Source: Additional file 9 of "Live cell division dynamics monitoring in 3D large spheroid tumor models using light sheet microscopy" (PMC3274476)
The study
The authors grow large multicellular spheroids of human tumour cells, engineer them to carry a fluorescent nuclear reporter, and image them in 3D with a home-made light-sheet microscope (SPIM) fitted with temperature and CO2 control and a gel sample holder.

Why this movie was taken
It is a live time-lapse of one HCT116 (human colon carcinoma) spheroid; no drug is mentioned for it. Histone H2B fused to the far-red protein HcRed labels chromatin, shown in greyscale. The clone was chosen so that only some of the cells express the reporter, so dark areas may still contain cells. Single panel: each frame is a maximum projection of 100 planes 1 µm apart (10× objective, NA 0.3), so nuclei at different depths overlap. One stack every 3 min; the number at top left matches minutes (0 to 90). Kept at 37°C, 5% CO2. No scale bar; acquisition pixel 0.645 µm, but the movie may have been rescaled. Horizontal stripes are a known artefact of the technique. White arrows were added by the authors.

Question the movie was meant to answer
Can individual labelled nuclei be followed over time in a living spheroid, and what, if anything, changes in their appearance or position?

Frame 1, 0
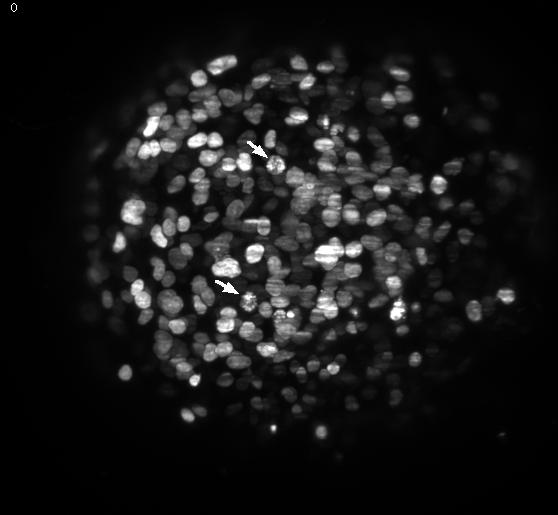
The spheroid is a ball of HCT116 colon carcinoma cells held together by cell-cell adhesion. In spheroids generally, outer cells have the best access to oxygen and nutrients and divide most, while deeper cells slow down. H2B-HcRed is built into nucleosomes, so it reports where chromatin is and how tightly it is packed. As a cell enters mitosis, its chromatin condenses into chromosomes, which align and then separate; in apoptosis, chromatin instead collapses into dense, smooth fragments. With a stack every 3 minutes, the recording should resolve either sequence and show whether nuclei keep their places among their neighbours.

At the start, most labelled cells look to be in interphase, with smooth, oval, fairly evenly filled nuclei. Their differing brightness probably combines uneven reporter expression, DNA content and depth, and dark gaps may hold unlabelled cells. The two arrowed cells differ: their chromatin is broken into coarse bright clumps within a rounded outline, suggesting condensation in prophase or prometaphase. One frame cannot exclude early apoptotic fragmentation; alignment into a plate followed by splitting would settle it. A few small, very bright bodies elsewhere, some in clusters, could be pyknotic or fragmented nuclei of dying cells, though compact mitotic chromatin is also possible.

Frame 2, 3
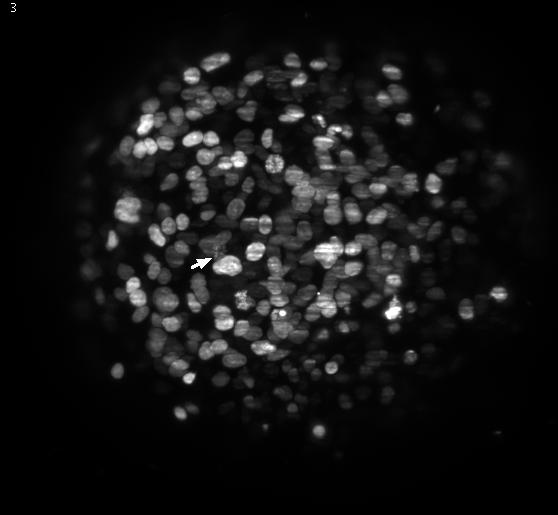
The two cells flagged earlier keep their chromatin condensed, but no plate or split has appeared, so mitosis is favoured and not yet proven. In the upper cell the chromatin still fills a round territory, now as many evenly spread granules, which fits late prophase, with chromosomes probably still confined by the nuclear envelope. The lower cell has lost its rounded outline and its clumps form an irregular cluster, as expected if the envelope has broken down and spindle microtubules are starting to pull on chromosomes in prometaphase; neither envelope nor spindle is labelled.

The newly arrowed cell, beside a large bright nucleus, carries faint, finely speckled chromatin that was already discernible at 0. It probably expresses little reporter and may also be condensing, though fragmentation remains possible.

Most interphase nuclei keep their shape and neighbours. Outer nuclei on every side shift the same way, by roughly a third of a nuclear width, while central ones barely move. That fits a slight tilt of the whole ball, with deeper nuclei displaced most, rather than a spin about the viewing axis or cell migration.

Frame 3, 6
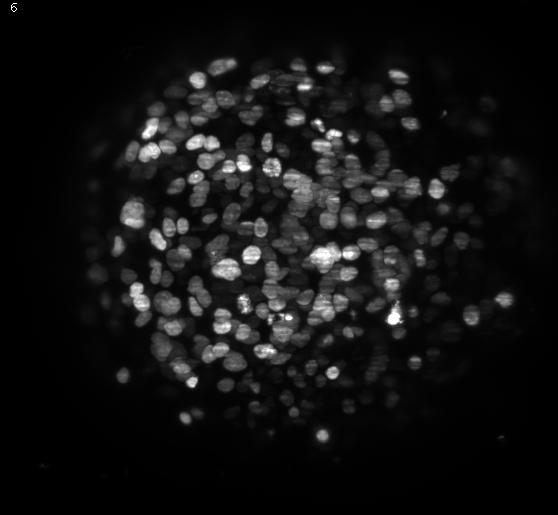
The lower condensed cell appears to be gathering its chromosomes: its loose cluster has become a narrower, brighter, elongated mass, as expected when kinetochore-attached microtubules draw chromosomes toward the spindle equator. That strengthens prometaphase, though the mass is still ragged, and a change in viewing angle could add to the narrowing. The upper cell keeps a round territory but its granules look coarser, so it still fits late prophase or early prometaphase. The faint speckled cell persists without forming a plate.

Near the lower cell, a nucleus that was already coarsely speckled has broken into separate compact bodies, lined up beside a smooth, dense body that was there from the start. This probably reflects apoptotic nuclear fragmentation next to an already pyknotic nucleus, although overlap in depth leaves open whether both belong to one cell.

Peripheral nuclei now shift back along the direction they had just moved in, again farther than central ones, and both also move together across it. This fits the spheroid tilting to and fro as one adhesive mass, and explains neighbours that seem to merge or part in projection.

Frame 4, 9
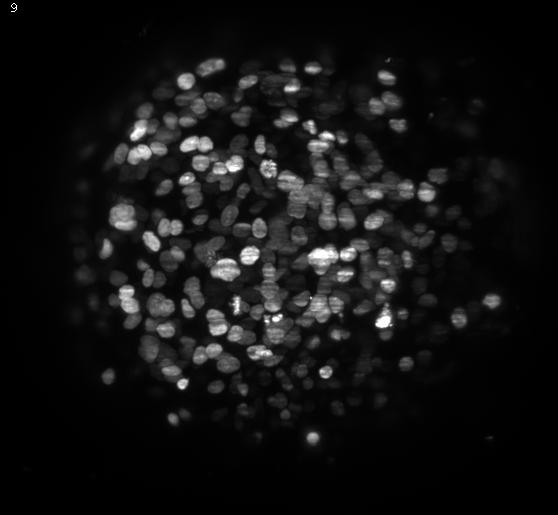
The lower condensed cell has now aligned its chromosomes: the ragged mass of 3 minutes ago has tightened into a narrow, bright bar, a metaphase plate seen edge-on. This settles mitosis over apoptosis for this cell, since dying chromatin would not be expected to pass from clumps through a gathering cluster to a plate. Balanced pulling on paired kinetochores probably holds the bar together, with the unlabelled spindle lying across it. Small bumps along its sides may be chromosomes still settling, and the sister chromatids have not separated.

The upper cell lags behind. Its chromatin is now coarser, with a jagged edge and dark gaps, which suggests well-condensed chromosomes and perhaps a recent loss of the nuclear envelope. The faint speckled cell remains granular without a plate.

The row of compact bodies near the plate persists, closer together but without mitotic order, which favours an apoptotic origin. Outer nuclei reverse direction once more, still moving farther than central ones, so the spheroid is rocking rather than rolling steadily one way.

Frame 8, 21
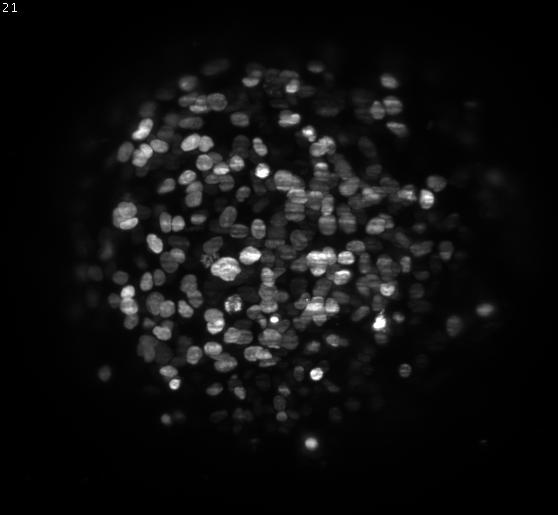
The lower mitotic cell held its metaphase plate edge-on until 18, then its chromosomes became a beaded ring with a dark centre. The ring is as long as the plate was but half as wide again, with two bright curved sides joined at their ends. This is probably early anaphase: the two sister sets part in the middle first while trailing chromosome arms still link them. A plate swung round to face the viewer is the alternative, and a wider split would decide.

The upper cell has drawn its coarse chromosomes into a compact, very bright mass, losing more than a third of its projected area between 9 and 12. Congression toward an obliquely viewed plate is likely, though no bar is visible.

The faint speckled cell now shows spiky strands around a darker middle, favouring a prometaphase rosette over fragmentation.

Of the presumed apoptotic bodies, one dense, smooth remnant stays obvious; the others have faded, merged or become hidden. Peripheral nuclei on all sides swing one way and then back at nearly every stack, with almost no net turn, so rocking of the spheroid is unlikely to explain the plate's change of shape.

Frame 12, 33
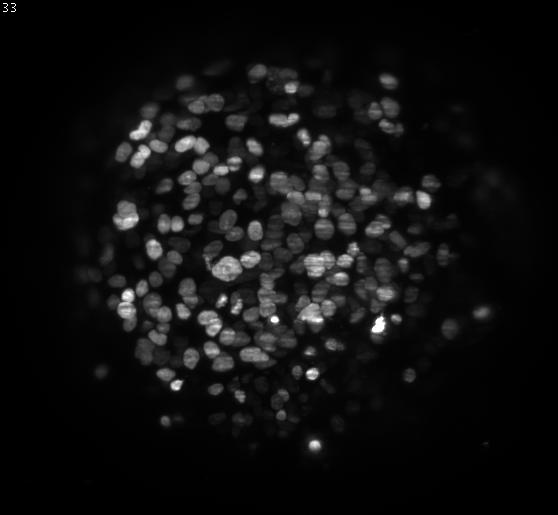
The lower mitotic cell has segregated its chromosomes. The ring becomes two parallel chromatin bars within 3 minutes, which confirms early anaphase at 21; after that fast step the gap widens only slowly, by about a fifth from 24 to 33. Separation this fast and symmetrical fits separase cutting cohesin in all sister pairs together, with spindle microtubules then pulling the sets poleward. By 33 the sets are somewhat dimmer and both lie tilted from their first orientation. That suggests late anaphase or early telophase with the spindle axis turning, and swinging anaphases have been filmed in other tumour spheroids (PMC5438690). The chromatin has not visibly reformed smooth nuclei, and the membrane is unlabelled, so cytokinesis cannot be judged.

The faint speckled cell has narrowed gradually from a rosette to a thin streak beside the large nucleus, probably by congression to an edge-on plate, though that nucleus may hide part of it. The upper cell shows no clear split, but from about 27 its compact mass starts to lose its extra brightness relative to interphase nuclei.

The dense apoptotic remnant persists unchanged, and most interphase nuclei keep their neighbours.

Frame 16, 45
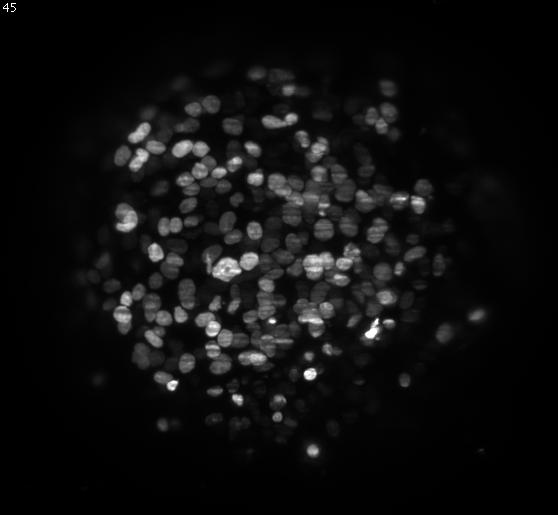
The lower mitotic cell's two daughter chromosome sets have moved only slightly farther apart and have dimmed further, so the fast poleward phase is over. The cell is probably in telophase, with the chromatin starting to loosen and envelopes reforming, although greater depth would also dim the signal. Both masses are still small and ragged, about 20 minutes after separation began, so neither has regained a smooth interphase outline.

The faint dividing cell beside the large nucleus has tightened its loose streak into a thinner, straighter bar. This supports an edge-on metaphase plate, with kinetochore tension lining up the last chromosomes, and no sister sets have split.

The dense apoptotic remnant shrinks abruptly between 36 and 39 to about half its apparent size, yet stays as bright as before, so compaction or loss of material cannot be separated from a change in depth or stripe shadow. Outer nuclei keep swinging together one way and back every 3 minutes while central ones move much less and keep their neighbours, which fits passive rocking of an intact adhesive mass.

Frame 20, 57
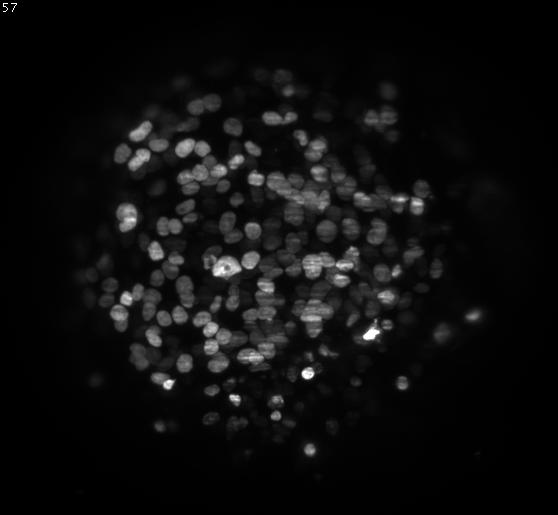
The faint dividing cell beside the large nucleus is probably entering anaphase. Its metaphase bar persists to about 51, becomes a rounded mass with a darker middle by 54, and now appears as two short, roughly parallel chromatin masses with a narrow gap. The lower mitotic cell went through the same bar, ring and paired-bar sequence, so sister chromatid separation, pulled poleward by the spindle, is the best reading. A plate that has tilted remains possible until the gap widens.

The lower cell's daughter sets draw slightly closer, by about a seventh. One has swollen to roughly one and a half times its area at 45 and is rounder, which fits chromatin decondensing in late telophase, while the other is still narrow. The upper cell's once compact mass has also broadened and faded toward interphase brightness, so it may have left mitosis with a sister set hidden behind it, though no split was seen.

The dense apoptotic remnant faded abruptly between 45 and 48, flickered weakly and is now almost undetectable. It may be breaking down or have been engulfed by a neighbour, though shadowing could also hide it. Most interphase nuclei keep their neighbours.

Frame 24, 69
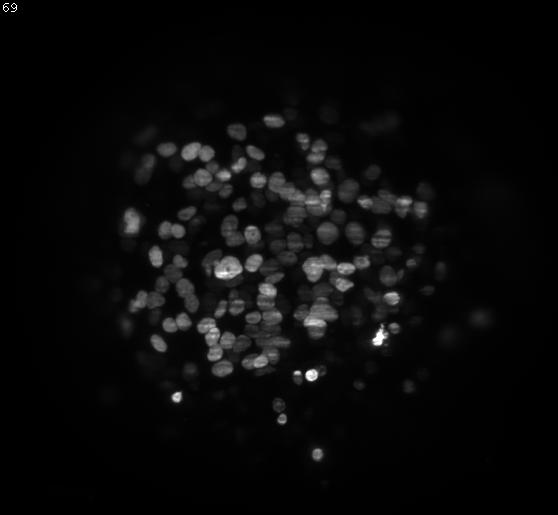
The faint dividing cell beside the large nucleus has probably separated its sister chromatids. Its chromatin stays ragged until 63, then shows two narrow, parallel strands from 66, the inner one lying against the large nucleus. The gap widens little in this projection, but in the authors' 3D rendering of this cell (Additional file 10) the ring opens into two distinct masses that move about a third farther apart over these minutes. That supports anaphase, with one daughter set partly hidden by the brighter nucleus.

The lower cell's likely daughter sets remain paired at about the same distance. One keeps filling out, consistent with chromatin decondensing as a nucleus re-forms, while the other stays narrow. The upper cell's mass now matches interphase nuclei in brightness.

Many rim nuclei vanish or blur together between 63 and 66, while central nuclei keep their shapes and neighbours. Simultaneous death around the whole edge within 3 minutes is implausible; the spheroid more likely shifted in depth relative to the imaged stack. The very bright, presumably pyknotic cluster near the edge looks knobbly after that step, so further apoptotic fragmentation cannot be inferred.

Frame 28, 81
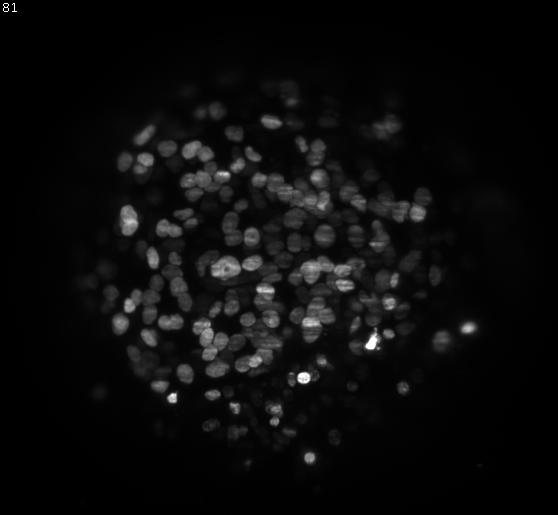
The spheroid's outer cells were not lost: between 69 and 72 their nuclei reappear together around most of the rim, with oval interphase outlines, and persist to 81. Chromatin could not disappear and recover so synchronously, so this supports the depth-shift reading. The bright pyknotic cluster also becomes more compact at that step, keeping small satellites. Small, speckled or hollow bodies returning at one edge may be dying or shed cells.

A dense apoptotic body also returns where the earlier remnant lay, weak at 72 and about twice as bright as interphase nuclei at 78, before dimming over a neighbouring nucleus. If it is the same body, it had been hidden rather than cleared.

The faint cell's outer daughter set moves away from the large nucleus by about a third of a nuclear width, merging with the tip of a dim neighbouring nucleus to look like a crescent. Its sister is lost against the large nucleus, but the 3D rendering (Additional file 10) shows two rounded masses still moving apart, so anaphase is well supported. The lower cell's likely daughters stay paired, one a smooth oval and the other narrow, nearly an hour after separation.

Central nuclei largely keep their neighbours, so tissue architecture remains stable.

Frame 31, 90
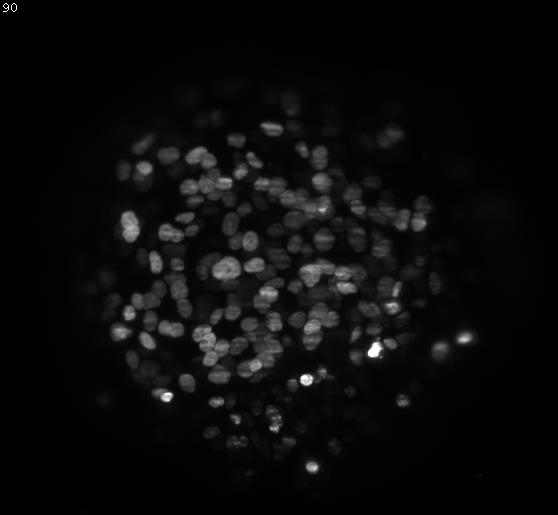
The spheroid stays structurally stable through these last 9 minutes. Most interphase nuclei keep their oval outlines and neighbours, and no new cell clearly enters mitosis or fragments. Rim nuclei move together, slip partly back, then move again, while central nuclei hardly shift. Such synchronised to-and-fro motion, seen since the first stacks, suggests passive rocking of an adhesive cell mass; active migration is unlikely.

The lower cell's likely daughter nuclei remain paired, one oval and the other narrow, so chromatin decondensation looks incomplete or is hidden by viewing angle. The faint cell's outer daughter set stays clear of the large nucleus and has lost its bright streaks, consistent with decondensing chromatin after division; its sister remains hidden in this projection.

The pyknotic cluster stays very bright, the small speckled bodies at the edge persist, and the dense remnant still shows as a spot over a neighbouring nucleus until 87, all fitting dying cells not yet cleared.

Overall, individual nuclei can be followed, with two supported divisions, one of them clear in projection; the 90 minutes show no net growth.

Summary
The spheroid behaved as a cohesive mass of HCT116 cells in which single cells divided or probably died while most interphase nuclei kept their shapes and neighbours. H2B-HcRed reported chromatin packing. The lower arrowed cell had condensed chromatin at 0, gathered its chromosomes by 6 and formed a metaphase plate at 9 that lasted to 18. The plate became a ring by 21, probably early anaphase, then two sets within about 3 minutes. By 33 both sets had tilted, and from about 57 one looked like a rounded nucleus, fitting telophase and decondensation.

The faint cell went from a rosette at 21 to a bar by 45 and a ring at 54, then parted from 57; the authors' 3D rendering (Additional file 10) shows its two sets still moving apart to about 81. The upper arrowed cell condensed, compacted abruptly at 9–12, then broadened and faded to interphase brightness by 69 without a visible split. A probable apoptotic nucleus broke up by 6; the dense body beside it faded at 45–48 but a matching body returned at 72–78, while a very bright, presumably pyknotic cluster persisted to 90. Rim nuclei swung together one way and back at almost every stack, suggesting passive rocking. Their loss at 63–66 and return by 72 probably reflects a depth shift.

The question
The movie answers the question largely yes, with limits. Many central nuclei can be followed by eye through 90 minutes, including the large bright nucleus and its neighbours (0, 33, 69, 90). The lower cell gives the clearest change in appearance: clumped chromatin at 0, a plate at 9 and separated sets by 24, with likely daughters at 69 and 90. The faint cell passes through the same stages later, although its inner daughter set is hidden by the large nucleus in projection. Positions change mainly by collective motion, with no convincing migration of individual cells. Tracking fails for some cells, because overlapping depths obscure the upper cell's outcome and rim nuclei drop out around 66–69. Fewer and dimmer nuclei at 90 cannot be read as cell loss, since depth changes and probable bleaching also reduce signal; bright nuclei lose about a third of their signal between 3 and 90.

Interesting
1. The faint cell seems to progress through mitosis more slowly than the lower cell: anaphase comes near 54–57, against roughly 21–24. This could mean a spindle-checkpoint delay, light stress or simply an earlier stage at the start. My confidence in the delay itself is low to moderate. Imaging tubulin and a checkpoint reporter, at different light doses, would test it.

2. One central nucleus stays much larger and brighter than its neighbours throughout. It could be polyploid, in G2, or several overlapping nuclei. I am confident of its persistence, but not of its ploidy. Individual planes, a membrane marker, and DNA-content measurement or FISH would distinguish these.

3. A dying cell can seem to be cleared when it is only hidden: one dense remnant drops out at 45–48, yet a body at the same place is bright again by 78, while the bright cluster lasts all 90 minutes. Depth or stripe shadow is the likeliest reason, and corpses in this spheroid may persist for over an hour. My confidence that it is the same body is moderate. Individual planes, a caspase reporter and a lysosomal dye, viewed from several angles, would test identity and engulfment.

